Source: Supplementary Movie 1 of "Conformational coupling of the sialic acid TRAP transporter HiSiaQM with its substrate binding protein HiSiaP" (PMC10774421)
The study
The authors use engineered disulfide bonds to lock parts of the Haemophilus influenzae sialic acid transporter HiSiaPQM in chosen shapes. HiSiaQM is the membrane part; HiSiaP (P) is the soluble protein that binds the substrate, sialic acid (Neu5Ac). They study how the two parts interact.

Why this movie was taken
It compiles the single-molecule TIRF recordings for the different protein combinations. There are no cells: purified, unlabelled QM sits in a DOPC lipid bilayer on a coverslip, and P carrying the dye AF647 is added. White signal is AF647; TIRF excites only a thin layer at the coverslip. There are 17 panels, each labelled below with the QM version, the P version and Neu5Ac (+ or -). wt is unlocked; CLOSED #1 and #2 are P designs locked closed. DOWN and UP #1 and #2 are locked QM designs, apparently the paper's inward-facing and outward-facing designs (the text does not define these labels). Exposure was 10 ms per original frame; playback timing is not stated. Scale bar 3 µm, valid for all panels.

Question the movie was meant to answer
How does labelled P appear and behave at the bilayer with each combination of QM version, P version and Neu5Ac?

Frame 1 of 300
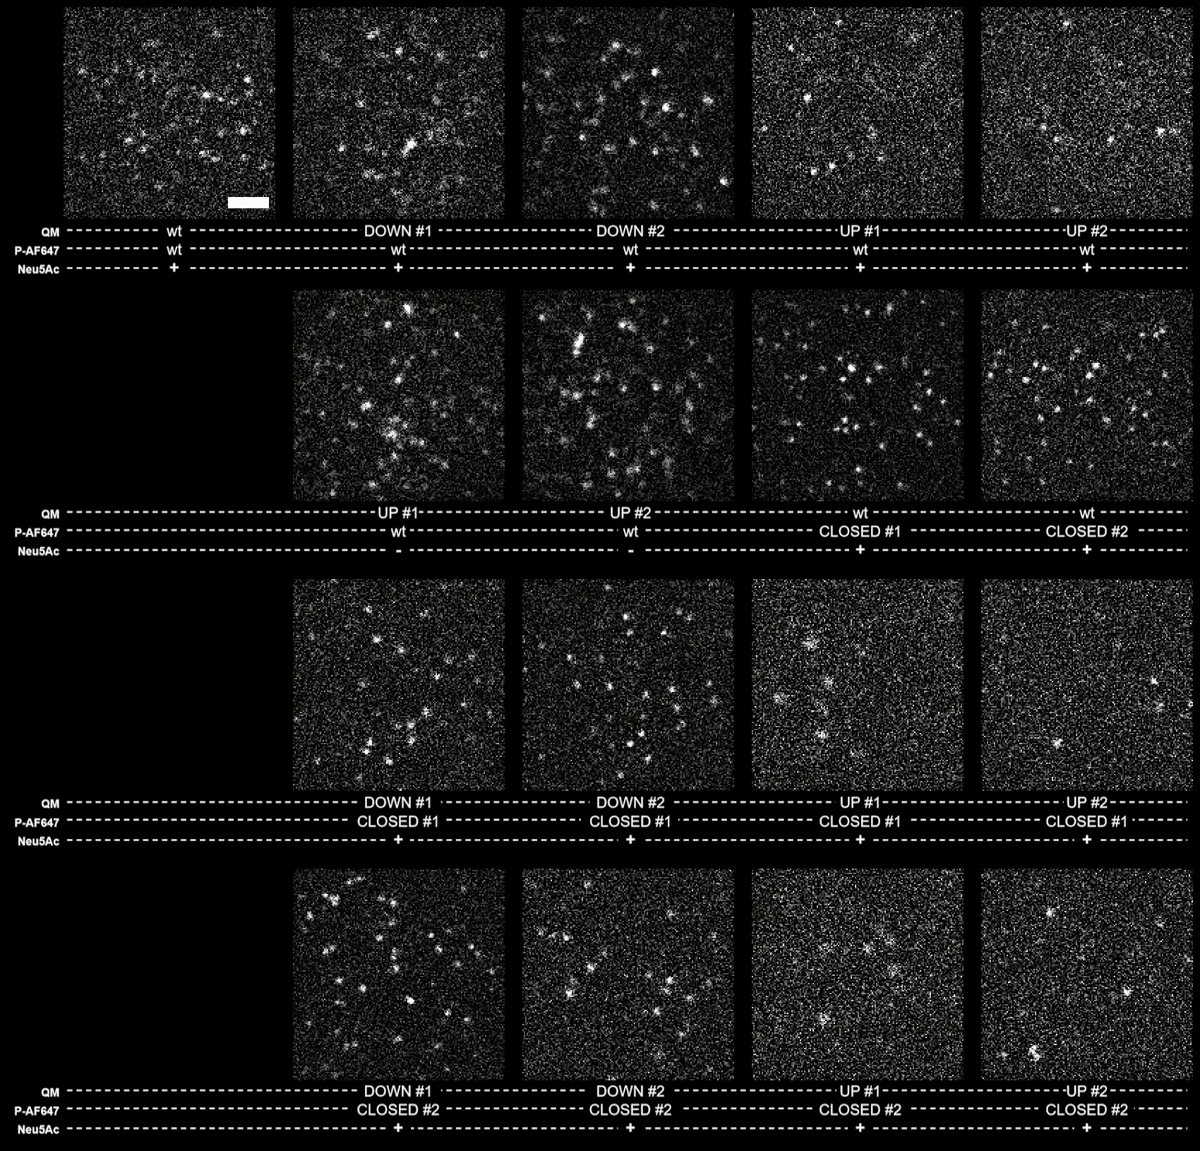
HiSiaPQM is a TRAP transporter, in which a soluble scavenger protein feeds a membrane pump. In related work, P closes around Neu5Ac like a flytrap and docks on QM. QM then carries the sugar across by an elevator-like movement driven by the Na+ gradient, and P must reopen to release its cargo and leave. Here disulfides freeze single steps of that cycle, so the experiment asks which P shape recognises which QM shape. Only P is labelled, so a compact spot is a P molecule that stayed near the bilayer and moved little during the 10 ms exposure, while a P diffusing freely in solution smears into haze.

P is already at the surface in every panel, but unevenly. CLOSED P gives many sharp spots over wt and DOWN QM, and only a few, often broader ones over UP QM. Wt P with Neu5Ac is also plentiful over DOWN and sparse over UP. Without Neu5Ac, UP panels hold many wt P signals, a good number of them dim and spread out. This fits closed P preferring DOWN QM, and perhaps open P accepting UP. One frame cannot separate docking from passing molecules or nonspecific sticking, and P concentration and display contrast may differ between panels, so persistence is the test.

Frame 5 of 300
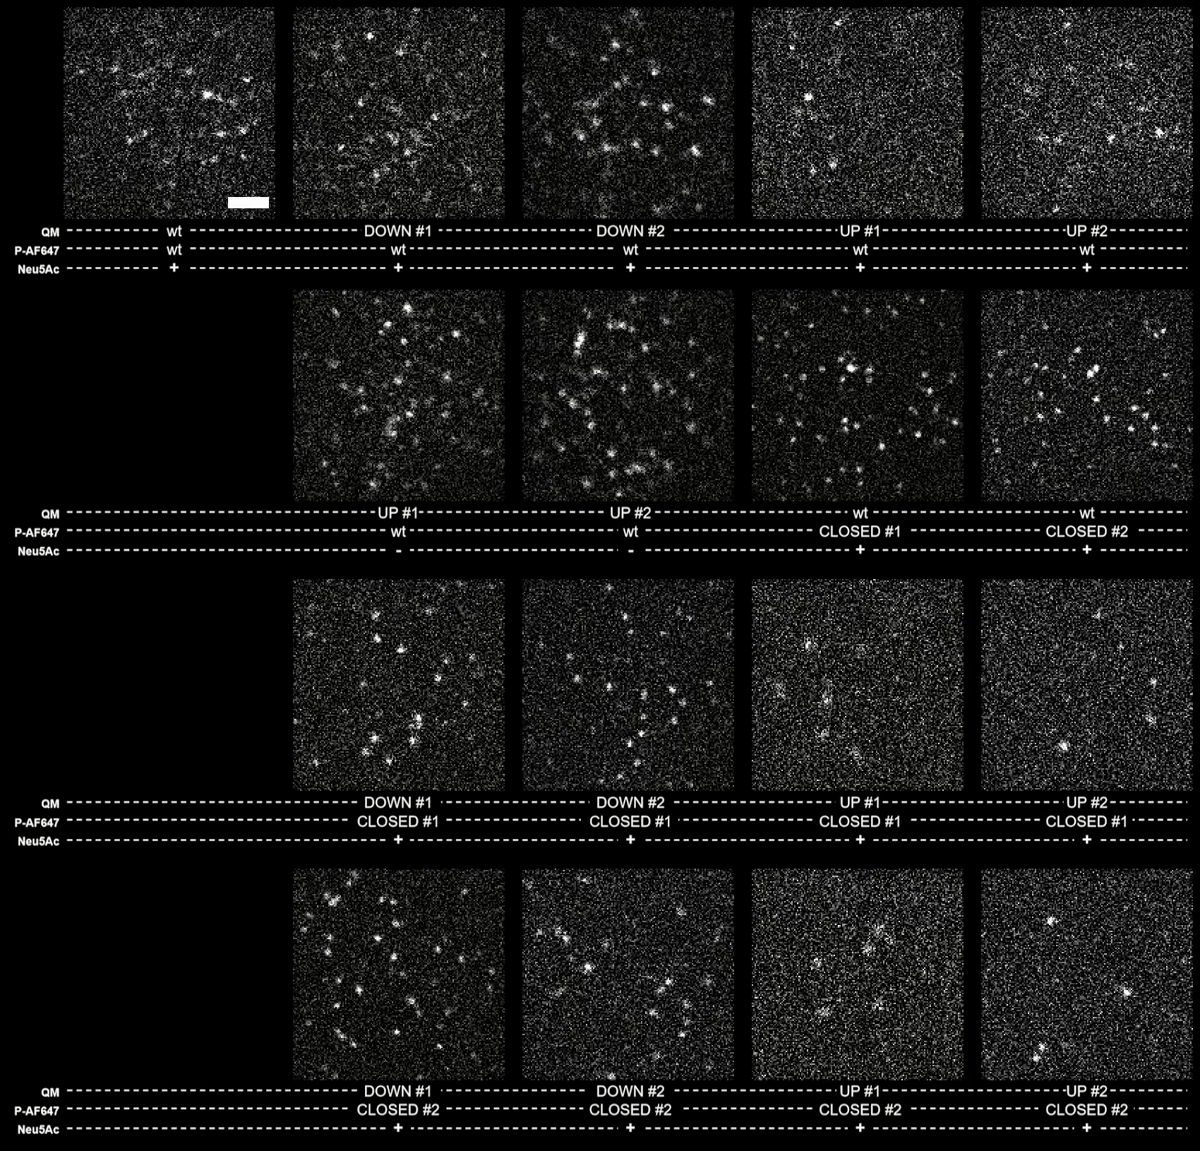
Closed P stays put, which is what docking on a slow membrane protein would look like. Over wt and DOWN QM, many CLOSED P spots remain at or near their first positions through all five frames, including a tight group of three CLOSED #1 molecules over wt QM. A QM complex in a bilayer would move little in such short steps, although P stuck to the glass would look the same.

Over UP QM, the few closed P signals are not simply passing either: most of the broad ones over UP #1 can be followed through these frames, some still and some shifting, so sticking or rare binding is possible. Wt P without Neu5Ac is mixed over UP. Dim signals rearrange between frames, but more than half of the spots on UP #1 and about two thirds on UP #2 are still at their sites at frame 5, close to the share for closed P on wt QM. One elongated deposit on UP #2 is probably aggregated or adsorbed P. Open P may therefore be held by UP QM and not just visit it. Wt P with Neu5Ac over DOWN #1 holds only about a third of its sites, so its abundance is not all stable docking.

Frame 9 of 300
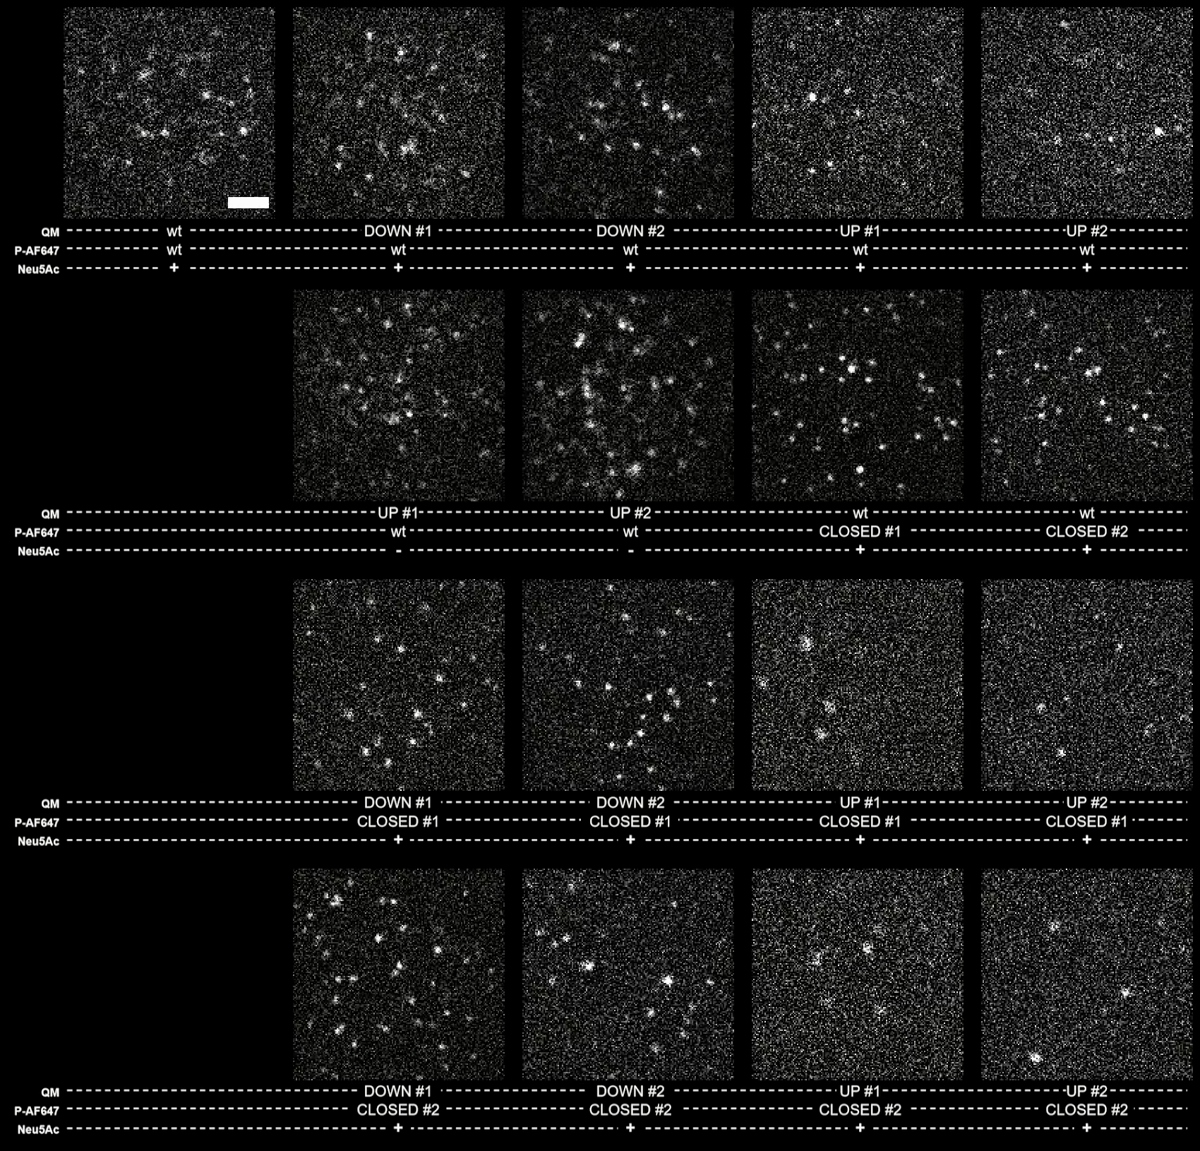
Closed P keeps holding its place over wt and DOWN QM, so these contacts outlast several more frames. Most of the sharp CLOSED spots remain close to their earlier positions, including the group of three over wt QM. Wt P with Neu5Ac does this partly: several molecules persist over DOWN #2, while DOWN #1 remains busier and less stable. Sugar-loaded wt P can probably still reopen, which might shorten its stays, whereas the locked form cannot.

Persistence alone does not prove docking, however. Even over UP QM, a few wt P spots with Neu5Ac stay put, perhaps stuck to the surface. The broad CLOSED signals over UP #1 also recur at or near the same sites; loosely held or out-of-focus P is possible.

Without Neu5Ac, wt P over UP keeps roughly two thirds of its sites while dimmer signals rearrange around them. Signal returns repeatedly to one patch over UP #1, which suggests a local sticky or QM-rich site.

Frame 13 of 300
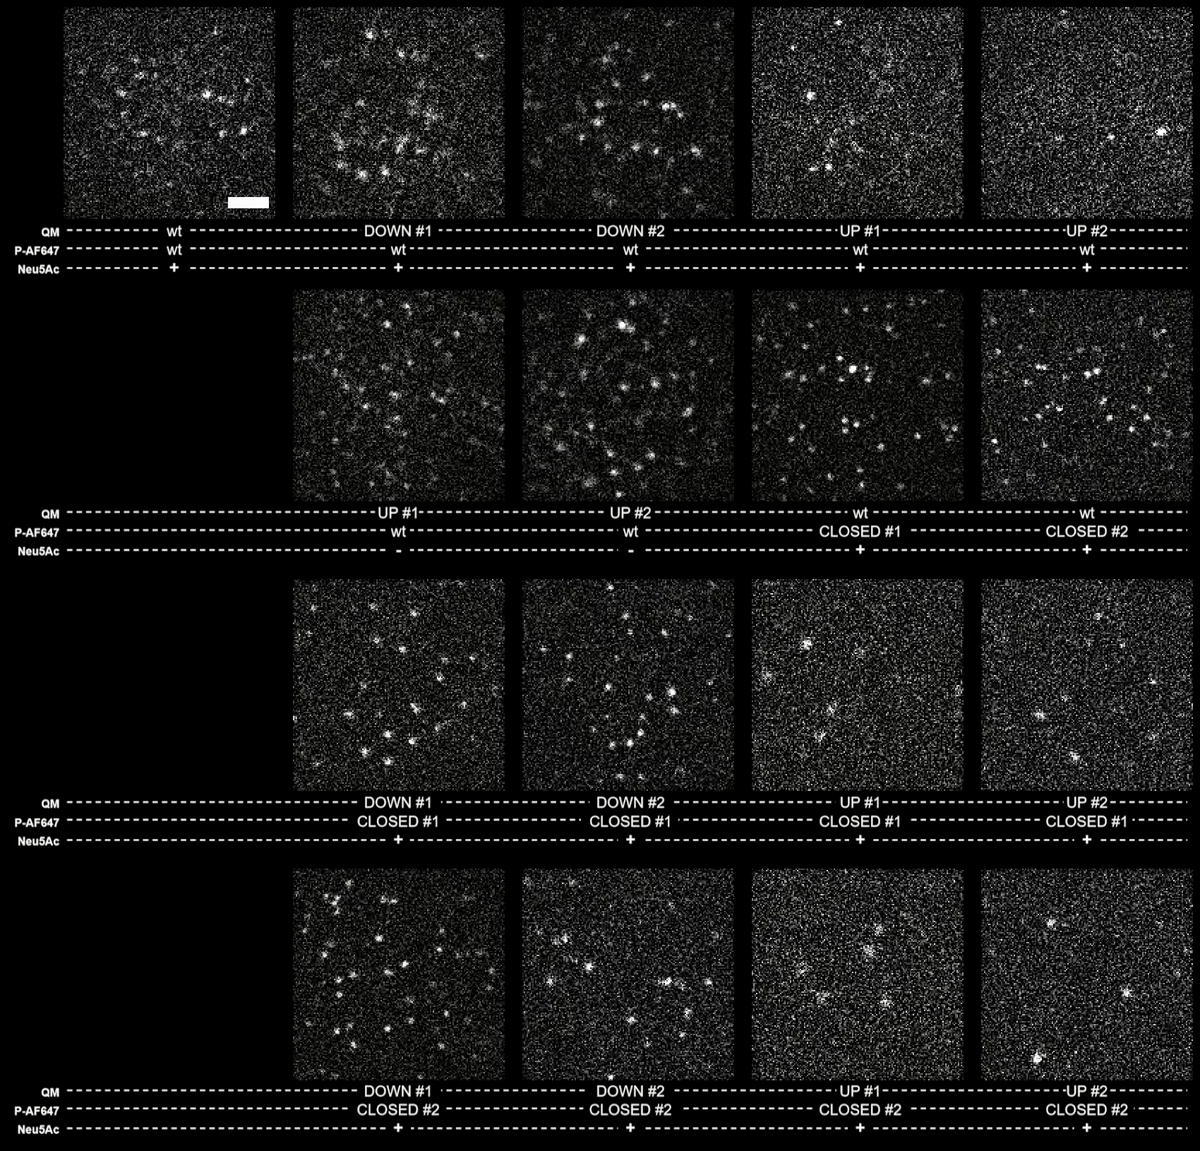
Closed P differs between QM shapes more clearly in how many molecules are held than in how long each stays. Most CLOSED spots over wt and DOWN QM keep their places, with a few possible short shifts among nearly stationary neighbours, so QM is either barely mobile here or P is partly stuck. The few CLOSED #2 signals over UP #2 are just as persistent. A few fixed adsorption sites could explain those, while the larger population over DOWN would need extra binding to QM, provided P loading and QM density are comparable.

Without Neu5Ac, the two UP designs part ways. Wt P over UP #1 keeps fewer than half of its sites and its recurrent patch has faded, so that patch is less likely to be a permanent deposit. Over UP #2, a cluster of broad signals disperses, yet most compact spots hold, so open P may dock there, or simply stick. Wt P with Neu5Ac still turns over on DOWN #1, while several molecules remain on DOWN #2.

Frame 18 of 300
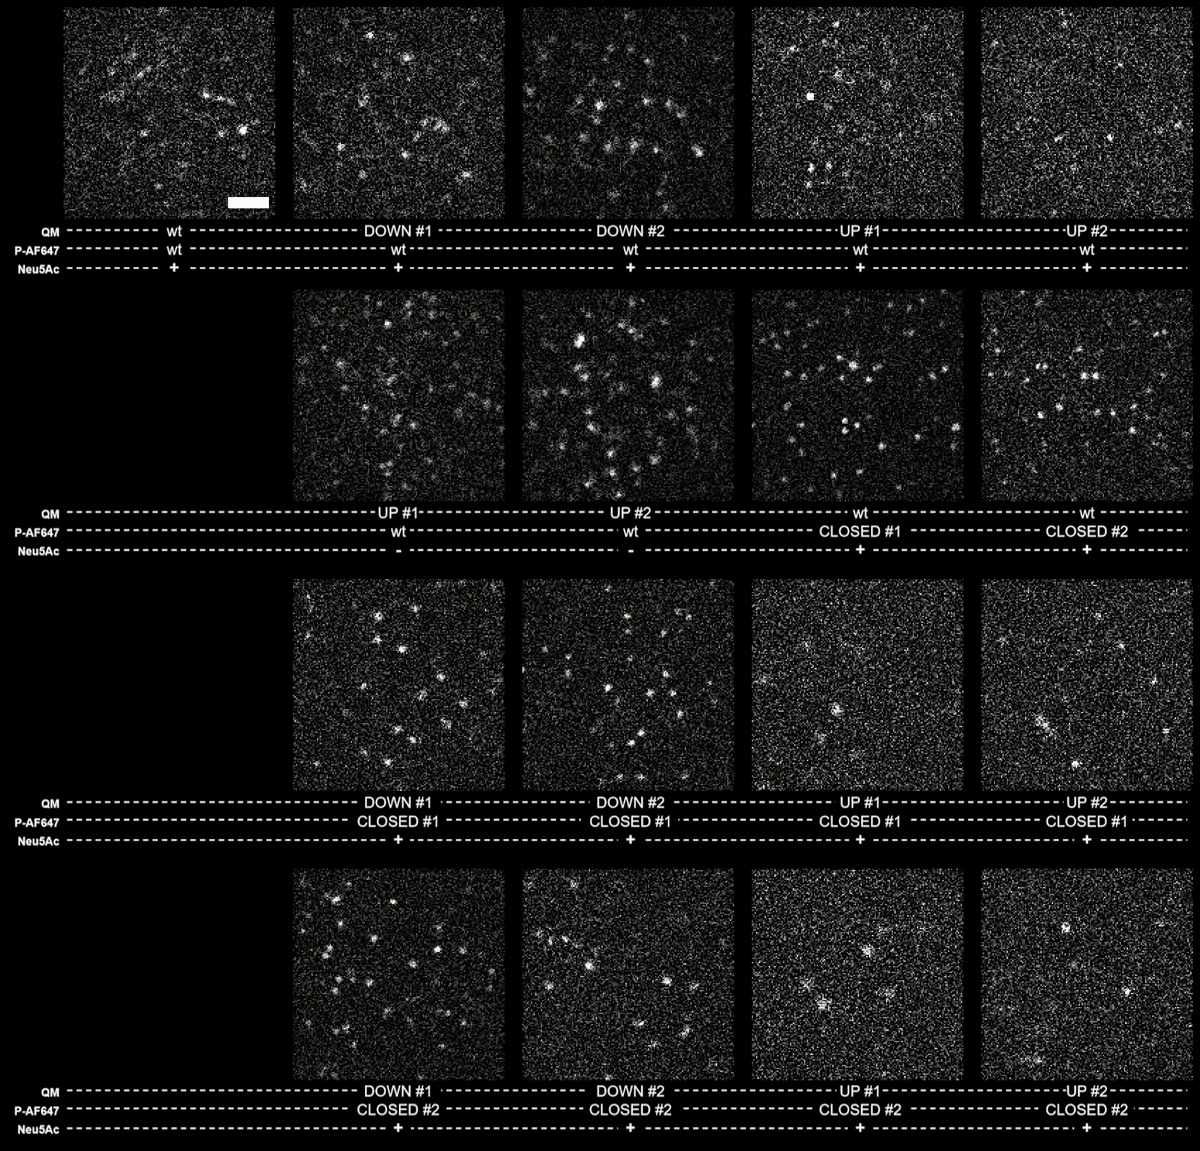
Closed P still keeps its hold on wt and DOWN QM. Over wt QM, the group of three CLOSED #1 molecules and two close pairs of CLOSED #2 stay almost in place. Over DOWN #1, some CLOSED #1 spots persist while others vanish, appear or perhaps shift slightly, so binding there is not simply a fixed set of stuck molecules.

Over UP #2, one bright CLOSED #2 signal proves to be two molecules: they overlap early in the interval, then draw apart side by side and look dimmer for it. Separating like this shows that at least one moves along the bilayer. A bright CLOSED #1 spot over UP #1 weakens but remains detectable. A bright sugar-loaded wt P over UP #2 drops to less than half its brightness for the last three frames without leaving its site, as blinking or loss of one of several dyes would do.

Without Neu5Ac, most wt P spots stay at their sites over UP #2, and one grows brighter. This keeps open P docking possible there, but local accumulation or sticking fits too.

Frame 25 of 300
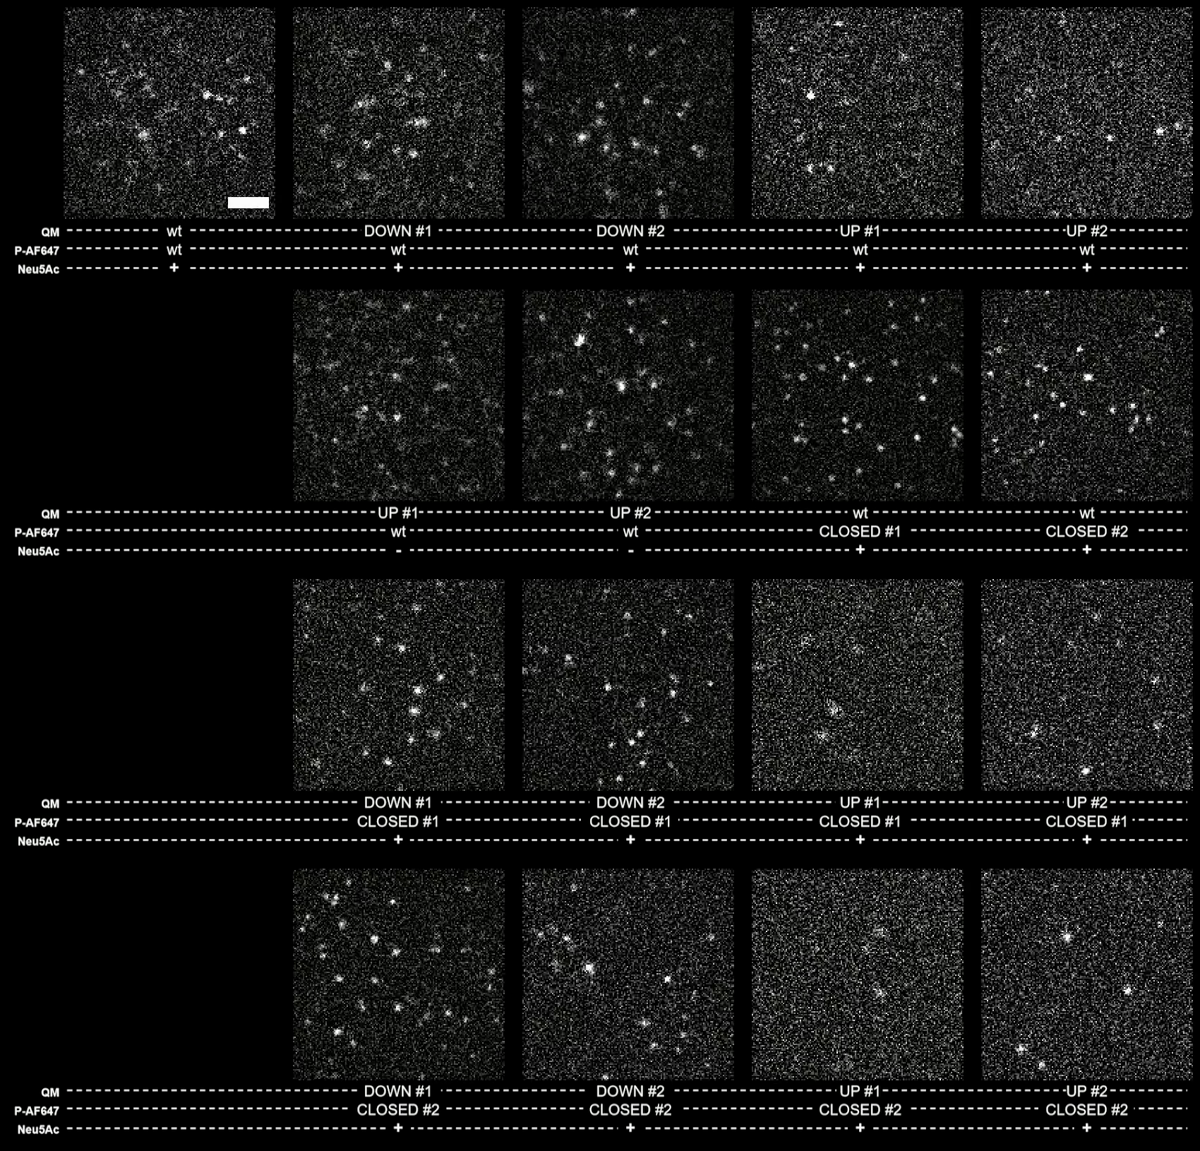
Closed P shows that its sites are not frozen: molecules that stay bound also move in the bilayer. Over wt QM, the CLOSED #1 trio stays put, while the central CLOSED #2 pair draws together until the two molecules overlap as one bright, elongated signal; its neighbouring pair remains, dimmer. Slowly mobile P–QM complexes would do this. Over DOWN #1, two bright CLOSED #1 spots now stand close together, because one of them travels about 1.4 µm from a site it shared with older neighbours within a few frames. Movement therefore explains this new pair better than fresh binding.

Over UP #2, one compact CLOSED #1 spot creeps about a micrometre without vanishing, so it is more likely bilayer-associated than stuck to glass. By contrast, several sugar-loaded wt P spots over UP #1 and UP #2 have hardly moved, which suggests adsorption.

Without Neu5Ac, the UP #2 wt P spot that had brightened dims but remains in place. This fits partial bleaching or loss from a small cluster, and weakens the case for single-molecule docking there.

